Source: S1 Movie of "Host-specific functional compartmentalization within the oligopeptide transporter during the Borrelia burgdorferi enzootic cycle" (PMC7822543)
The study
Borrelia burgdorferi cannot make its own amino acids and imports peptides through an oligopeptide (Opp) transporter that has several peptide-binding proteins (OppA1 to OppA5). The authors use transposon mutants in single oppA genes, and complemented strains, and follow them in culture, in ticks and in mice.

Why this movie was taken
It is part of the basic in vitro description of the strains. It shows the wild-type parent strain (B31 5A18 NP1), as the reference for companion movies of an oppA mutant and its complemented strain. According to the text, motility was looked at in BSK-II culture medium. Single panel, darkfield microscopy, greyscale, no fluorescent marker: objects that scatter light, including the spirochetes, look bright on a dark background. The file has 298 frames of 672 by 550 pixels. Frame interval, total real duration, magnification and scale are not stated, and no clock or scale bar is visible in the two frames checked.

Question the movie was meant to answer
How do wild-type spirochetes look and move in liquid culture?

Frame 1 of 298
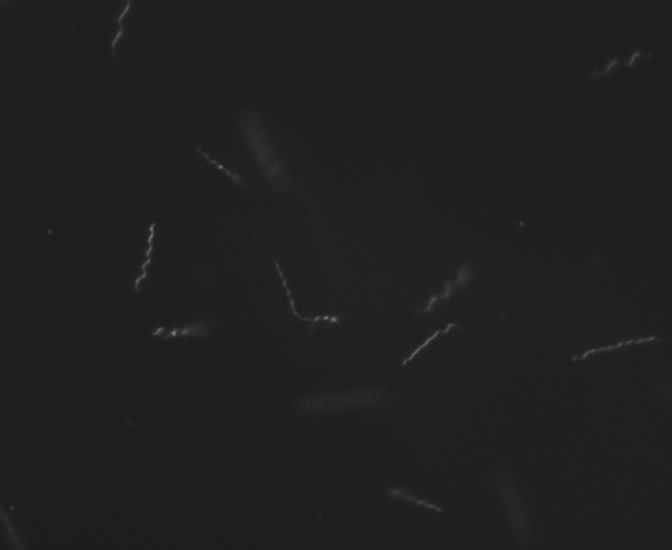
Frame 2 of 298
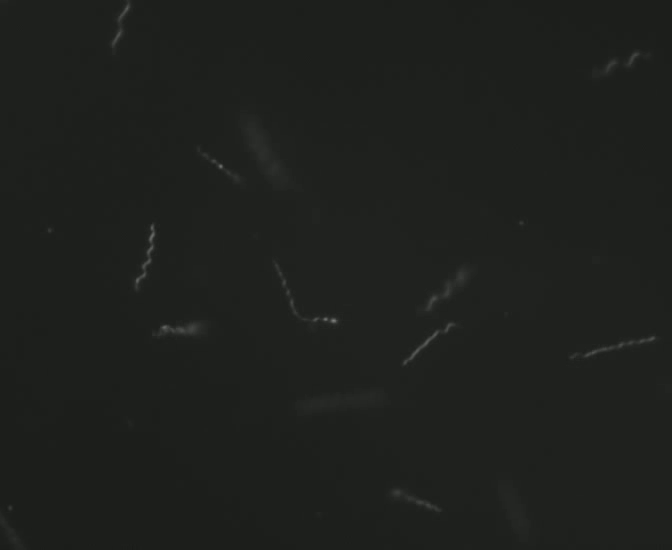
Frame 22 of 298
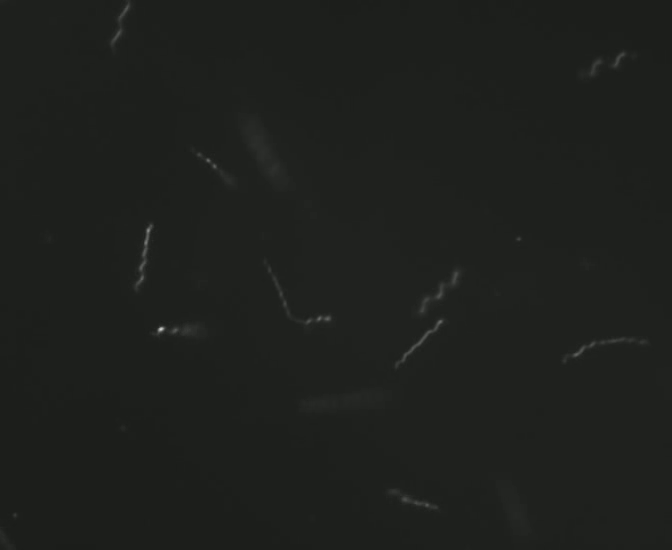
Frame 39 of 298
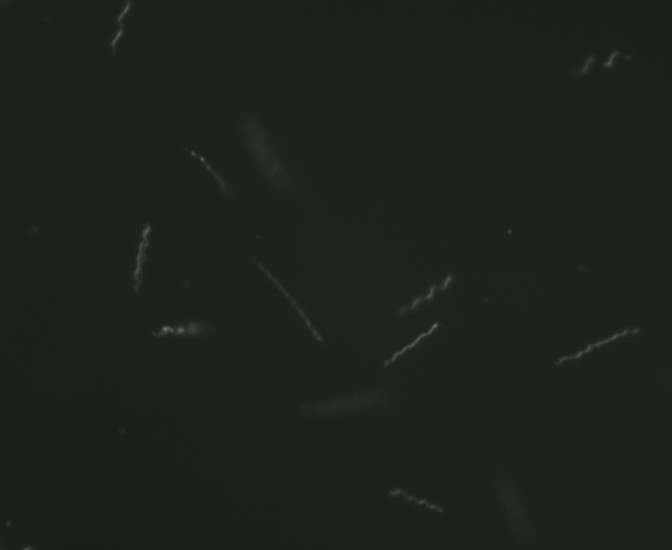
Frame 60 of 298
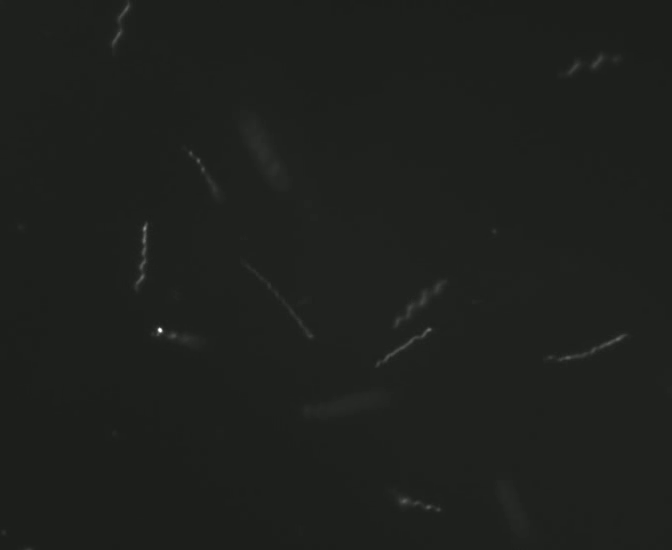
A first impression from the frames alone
The cell refolds at about the same point on its body after straightening fully. Seen: the corner at frames 1-26 divides the body at roughly 0.6 of its length from the upper end. The corner disappears by 31. When the cell folds again at 167-172 the corner lies at about the same fraction from the same end, by rough measurement on the contact sheets. The long gentle bows in between peak nearer mid-body. Inference: the fold may mark a structurally special place that lasts through the straight period, such as a division site, a local cell-wall difference, or the end of one flagellar bundle where the two overlap. A fold produced wherever opposing thrusts happen to meet need not return to one off-centre spot. The notes call both folds mid-body and do not compare their positions.

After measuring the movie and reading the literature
A Lyme spirochete refolds near one spot
One long wild-type Lyme disease bacterium folded in four separate periods, to either side and straightening in between; three of the four folds centred on nearly the same off-centre place about two-thirds along its body and the fourth did so more loosely, but the movie cannot show what, if anything, is special there.

What the fold site is cannot be tested here: that needs labelled flagella, wall or septum in many folding cells. What can be tested is whether one cell refolds at the same place.

Borrelia burgdorferi is driven by flagellar bundles anchored at both ends that overlap in the middle, and it runs, flexes and reverses, so folding itself is ordinary. I traced one long wild-type cell through the movie. It folded in four periods: frames 1-27, 168-190, about 207-236, and 239 to the end. The first is followed by some 135 straight frames; after that the side of the fold alternates and the cell passes through straight shapes.

One method applied to every fold puts the bend at 61, 61 and 65 px from the upper end of a 96 px smoothed body in the first three, or 0.64-0.68 of the length; the separate two-line fit agrees. The fourth is looser: it begins around 75 px (6 of 11 frames within 55-75 px) and settles at 63 px (39 of 49). Synthetic rods with known corners were recovered to within 0.03 and evenly bowed rods gave scattered positions, so the method could have found another answer. The fold spans about two wave pitches, a region rather than a point.

Some measurements go the other way. Five blurred frames between folds fit at 0.77-0.81. A stricter search finds three episodes at 0.63, 0.77 and 0.69. In the straight period the site is hardly more flexible than elsewhere, and waves cross it with normal contrast. Only the first and second folds are separated by a long straight period, so independent evidence is small.

The site's cause is inference. A bundle boundary fits two-way folding and full straightening. A division site suits a cell that may be about 28 um long, if its wave pitch is the usual 2.8 um, and kinks at division sites are mentioned for flagellin-depleted cells, but division and growth zones lie at the quarters and the middle. A steady imbalance of thrust would need no structure at all.

The two-thirds site was found in this one cell and in neither other movie. Two cells of the oppA2 mutant bend repeatedly near positions of their own; one other wild-type cell spreads over a quarter of its length and another switches ends; no qualifying episode occurred in the complemented strain.

The source paper says only that motility was normal; S1 Fig, Fig 1 and Fig 4 do not address bending. Key motility papers could not be opened. The recurrence is real in one cell, a favoured site is likely, and its meaning is open.

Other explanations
1) No special structure (~35%): a steady imbalance of thrust between the ends, or chance, places the fold. For: B, C and D follow one another closely; one random refold would land within 0.05 of the first about 1 time in 6 (inference, uniform over 0.2-0.8); fold D starts elsewhere. Against: A to C are far tighter than an even bow gives in the control.
2) Division site or nascent septum (~25%). For: a long cell; kinks at division sites are mentioned in flagellin-depleted cells. Against: growth and division zones are reported at 1/4, 1/2 and 3/4, the fold is at 0.64-0.68, and no gap is visible in the straight period. A late unequal division is not excluded.
3) Projection or tracking artefact (~5%). For: the projected length falls to 100 px in B and 104 px in C, and frames 250-298 touch a neighbour. Against: distance from the upper end is insensitive to lower-arm tilt, and synthetic corners are recovered to within 0.03.
4) Contact with glass or a particle (~5%). For: a speck lies near the cell. Against: the speck is also beside the straight cell, is clear of the later folds, and is not seen at fold A. Contact with the glass itself was not testable.

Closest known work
Nearest opened: PMC7851697: flagellin-depleted, nearly straight cells show 'the occasional kink at the division site', and wild-type bundles overlap at the cell centre. Same: a localised kink in live cells. Left as new: repeated two-way refolding of one motile wild-type cell near one off-centre place, with straight shapes between.
PMC10703414 (opened): run, flex and reverse modes; flexing is normal, fold position along the body not found in the passages read.
PMC8609358 (opened): bundles overlap mid-cell; background.
PMC13712777 and PMC13393453 (opened): growth and division at 1/4, 1/2, 3/4; wild-type length 17.27 +/- 3.39 um; nothing on bending in the passages read.
Not openable: PMC122921, PMC4995948, PMC3771095, PMC3286914. The motility papers most likely to discuss flex geometry are among these, so absence from print is not established.

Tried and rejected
First tracker seeded off the cell: failed, redone with overlays.
Wave direction per arm: waves almost stop in fold A and mostly run the other way at the onset of fold B, but shifts approach half a pitch and correlations fall, so direction may be aliased; thrust opposition is untested.
Band-contrast search for a permanent gap at the site: none, against a visible structural mark.
Straight-period compliance: hardly raised at the site, against a strongly soft hinge.
Shuffling across 5 cells and 24 episodes: p=0.0006 for signed position but p=0.81 measured from the nearer end; episodes are not independent and many sit at search limits. Not used as proof.
Normalised-chord search: 0.63, 0.77, 0.69, a looser recurrence than the fixed-chord result.
My first version counted five folds; D and E have the same sign and no straightening between, so they are now one.

